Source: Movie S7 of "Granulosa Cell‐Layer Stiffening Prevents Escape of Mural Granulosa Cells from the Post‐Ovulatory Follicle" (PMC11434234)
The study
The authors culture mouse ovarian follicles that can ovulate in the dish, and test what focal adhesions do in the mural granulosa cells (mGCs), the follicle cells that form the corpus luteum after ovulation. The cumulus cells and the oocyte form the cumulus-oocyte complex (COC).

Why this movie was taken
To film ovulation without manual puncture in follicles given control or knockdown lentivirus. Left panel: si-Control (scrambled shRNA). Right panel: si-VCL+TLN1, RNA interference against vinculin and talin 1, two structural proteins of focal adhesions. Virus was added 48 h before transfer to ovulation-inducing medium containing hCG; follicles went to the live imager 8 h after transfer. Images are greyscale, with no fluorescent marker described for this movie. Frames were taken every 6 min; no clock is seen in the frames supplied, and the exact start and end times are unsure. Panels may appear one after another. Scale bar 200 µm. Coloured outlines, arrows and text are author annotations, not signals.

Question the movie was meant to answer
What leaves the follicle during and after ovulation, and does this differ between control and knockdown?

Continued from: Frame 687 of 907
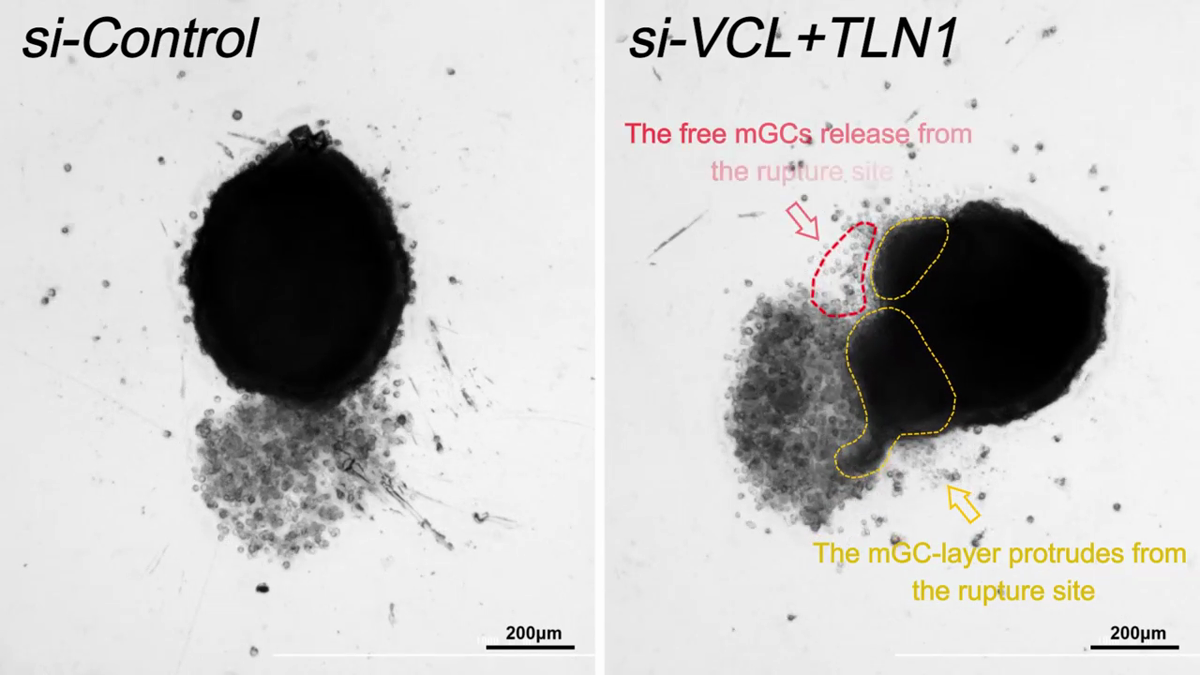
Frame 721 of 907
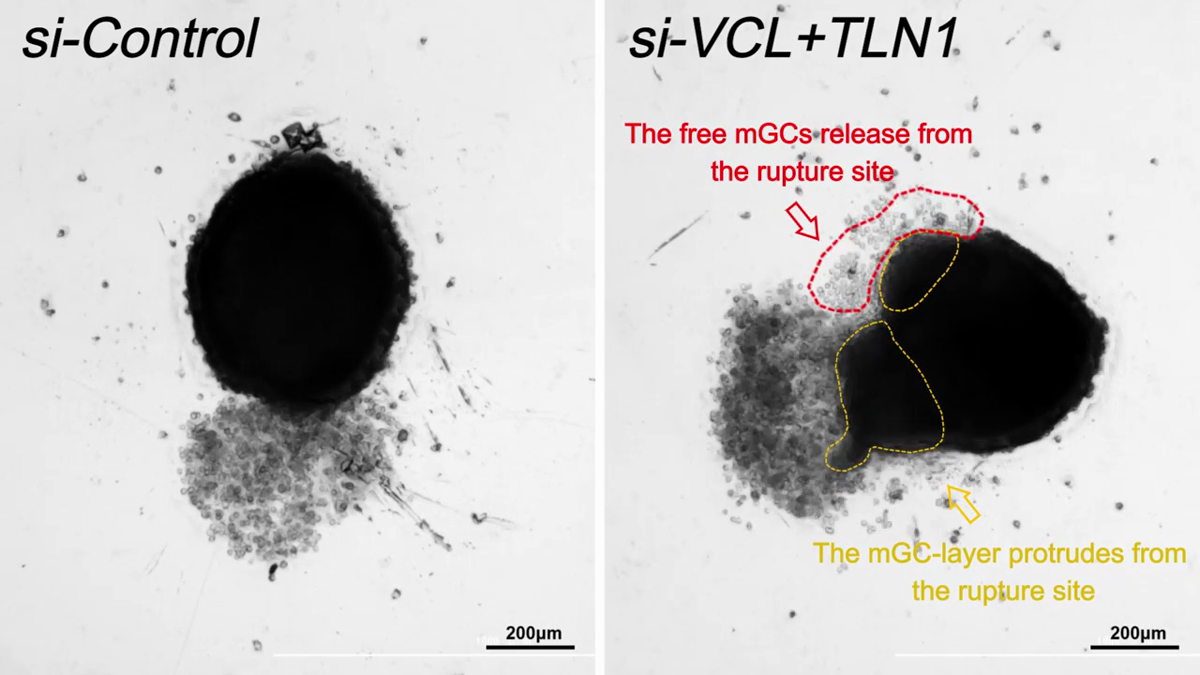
The knockdown follicle is shedding more single cells at its rupture site. Rounded cells beside the second mGC patch become more numerous and fill the gap toward the COC, and a loose band now also follows the patch's outer edge along the wall. With little talin 1 and vinculin to grip the matrix, mGCs that also lose contact with their neighbours could drift or crawl away one by one. My last note suggested cells simply left behind; the denser gap makes some new release likelier. Even so, the wall retreats by roughly 50-60 µm, partly in a late step, exposing cells already bordering it, and the author outline expands. Detached cumulus or surface cells remain possible.

The main mGC sheet stays joined to the interior and its knob shortens slightly, so continued extrusion there is not evident.

The control's COC shifts and spreads sideways slightly. Its pointed far wall rounds off beneath the clump, probably through rolling or slight relaxation, and neither an mGC sheet nor a comparable cluster of free cells appears.

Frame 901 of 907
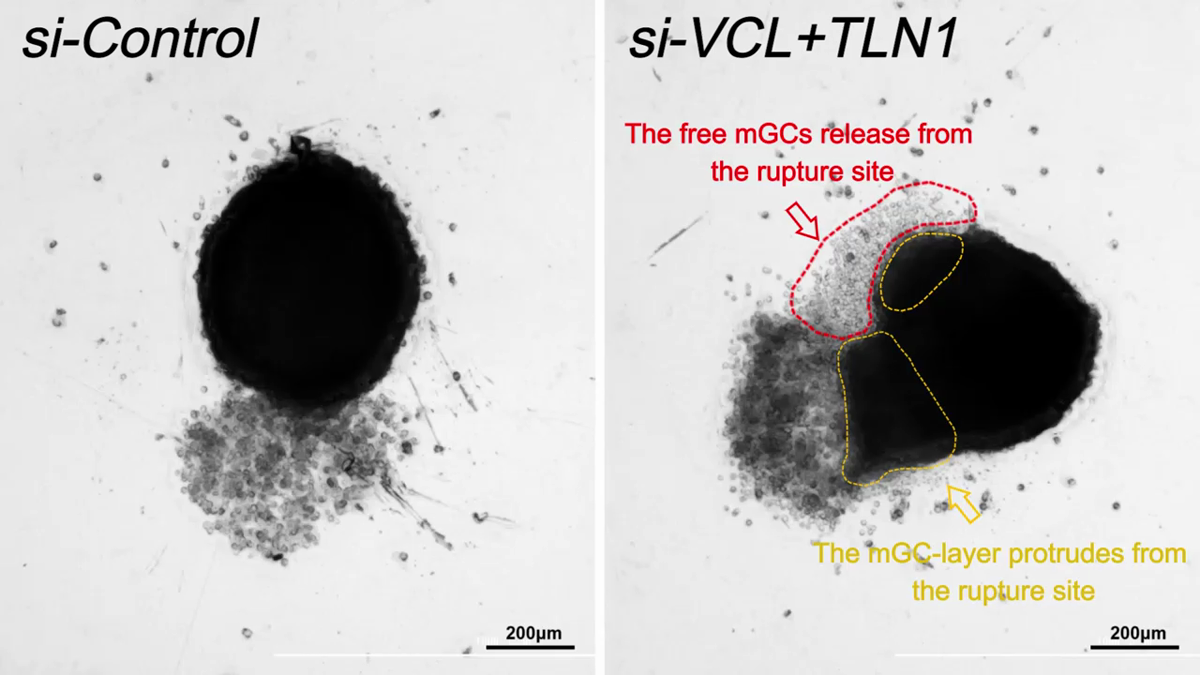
The knockdown follicle adds to the cells spilling beside its opening, while the control still releases only its COC. Small, pale cells pack more densely between the second mGC patch and the COC, and their territory reaches roughly 50-60 µm further. This time the adjacent wall barely retreats, so exposure by a moving wall explains less and continued single-cell release is likelier. The COC's near edge withdraws by about 70 µm, however, so some may be cumulus cells left behind.

The main mGC sheet loses its knob and forms a blunt, broad wedge still joined to the interior. Its overall size hardly changes, which suggests cohesive cells rounding up or turning, not clear new extrusion. The COC also looks more compact.

These changes come early. Later even loose cells freeze in both panels, probably a held ending, so final stability is untested. Overall, in this single unmarked pair, talin 1 and vinculin appear dispensable for rupture but important for retaining mGCs, the future luteal cells.

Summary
In ovulation generally, hCG drives cumulus expansion and wall breakdown. The COC leaves, while mGCs stay behind as future luteal cells. Focal adhesions probably help anchor them, with talin 1 linking matrix-bound integrins to actin and vinculin reinforcing the link.

Both follicles start closed and about 530 µm across (frame 33). The control swells by about 5% in projected area; the knockdown does not (33-143). Both rupture at one site by frame 183, each COC emerging over roughly 30-40 minutes, and the image is then held to 273. By frame 357 the control has released a loose COC, and a dense tissue labelled mGC layer accompanies the knockdown COC. Loose cells gather on the knockdown wall above the COC (by 397), and a second dense patch appears there by 469. The follicle then swings beside its stationary COC with the sheet still joined (469-573). Cells labelled free mGCs are present by 687 and denser by 901. The control COC stays beside its opening throughout.

The panels do not share a playback rate. Each shows about 150 different images, roughly 15 h at 6 min each, but before rupture the control's change about twice as often, and afterwards less often than the knockdown's. Counting different images puts rupture about 4 h into imaging in the knockdown and 8 h in the control, or some 12 and 16 h after transfer if both panels begin at the start of imaging. Eggs left other isolated mouse follicles at 12.6 ± 1.4 h after hCG (PMC11567896). The apparent simultaneity is therefore not evidence of equal timing, and one pair cannot show a real delay.

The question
Partly answered. The control releases a COC, with no dense sheet following it (frames 357, 469, 901). The knockdown releases a COC plus dense tissue continuous with the interior (357, 469), then many single cells beside the opening (687-901). Both follicles rupture, so the clearest difference is what follows the COC out. This fits mGCs needing talin 1 and vinculin to stay anchored.

Identifying the sheet and single cells as mGCs rests on the authors' labels, since no marker is described. Rolling and redrawn outlines inflate some changes, knockdown is not measured here, and there is one follicle per condition.

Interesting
1. The knockdown tissue leaves first as a sheet, later beside single cells that collect on both sides of the opening. Cell-cell junctions may hold mGCs together after matrix grip weakens, then fail. Moderately confident about the order, less about cause. Test: image labelled N-cadherin and mGC membranes, and block cadherin.

2. The free cells look smaller and paler than the cumulus cells in the nearby COC (frame 901). This supports a different origin, but they could also be dying or fragmenting after detachment. Low confidence, because focus and dispersal affect appearance. Test: a granulosa lineage reporter with cumulus markers and a live caspase sensor; replate the cells and measure progesterone.

3. The control body gains about 5% in projected area before rupture and loses about as much afterwards, while its COC's visible area grows by roughly half between frames 357 and 901. The COC may swell mainly after exit as hyaluronan takes up water, while retained layers keep the body's form. Moderately confident in size, low in mechanism; depth is unseen. Test: three-dimensional volume imaging with a hyaluronan probe, with or without hyaluronan synthesis inhibition.

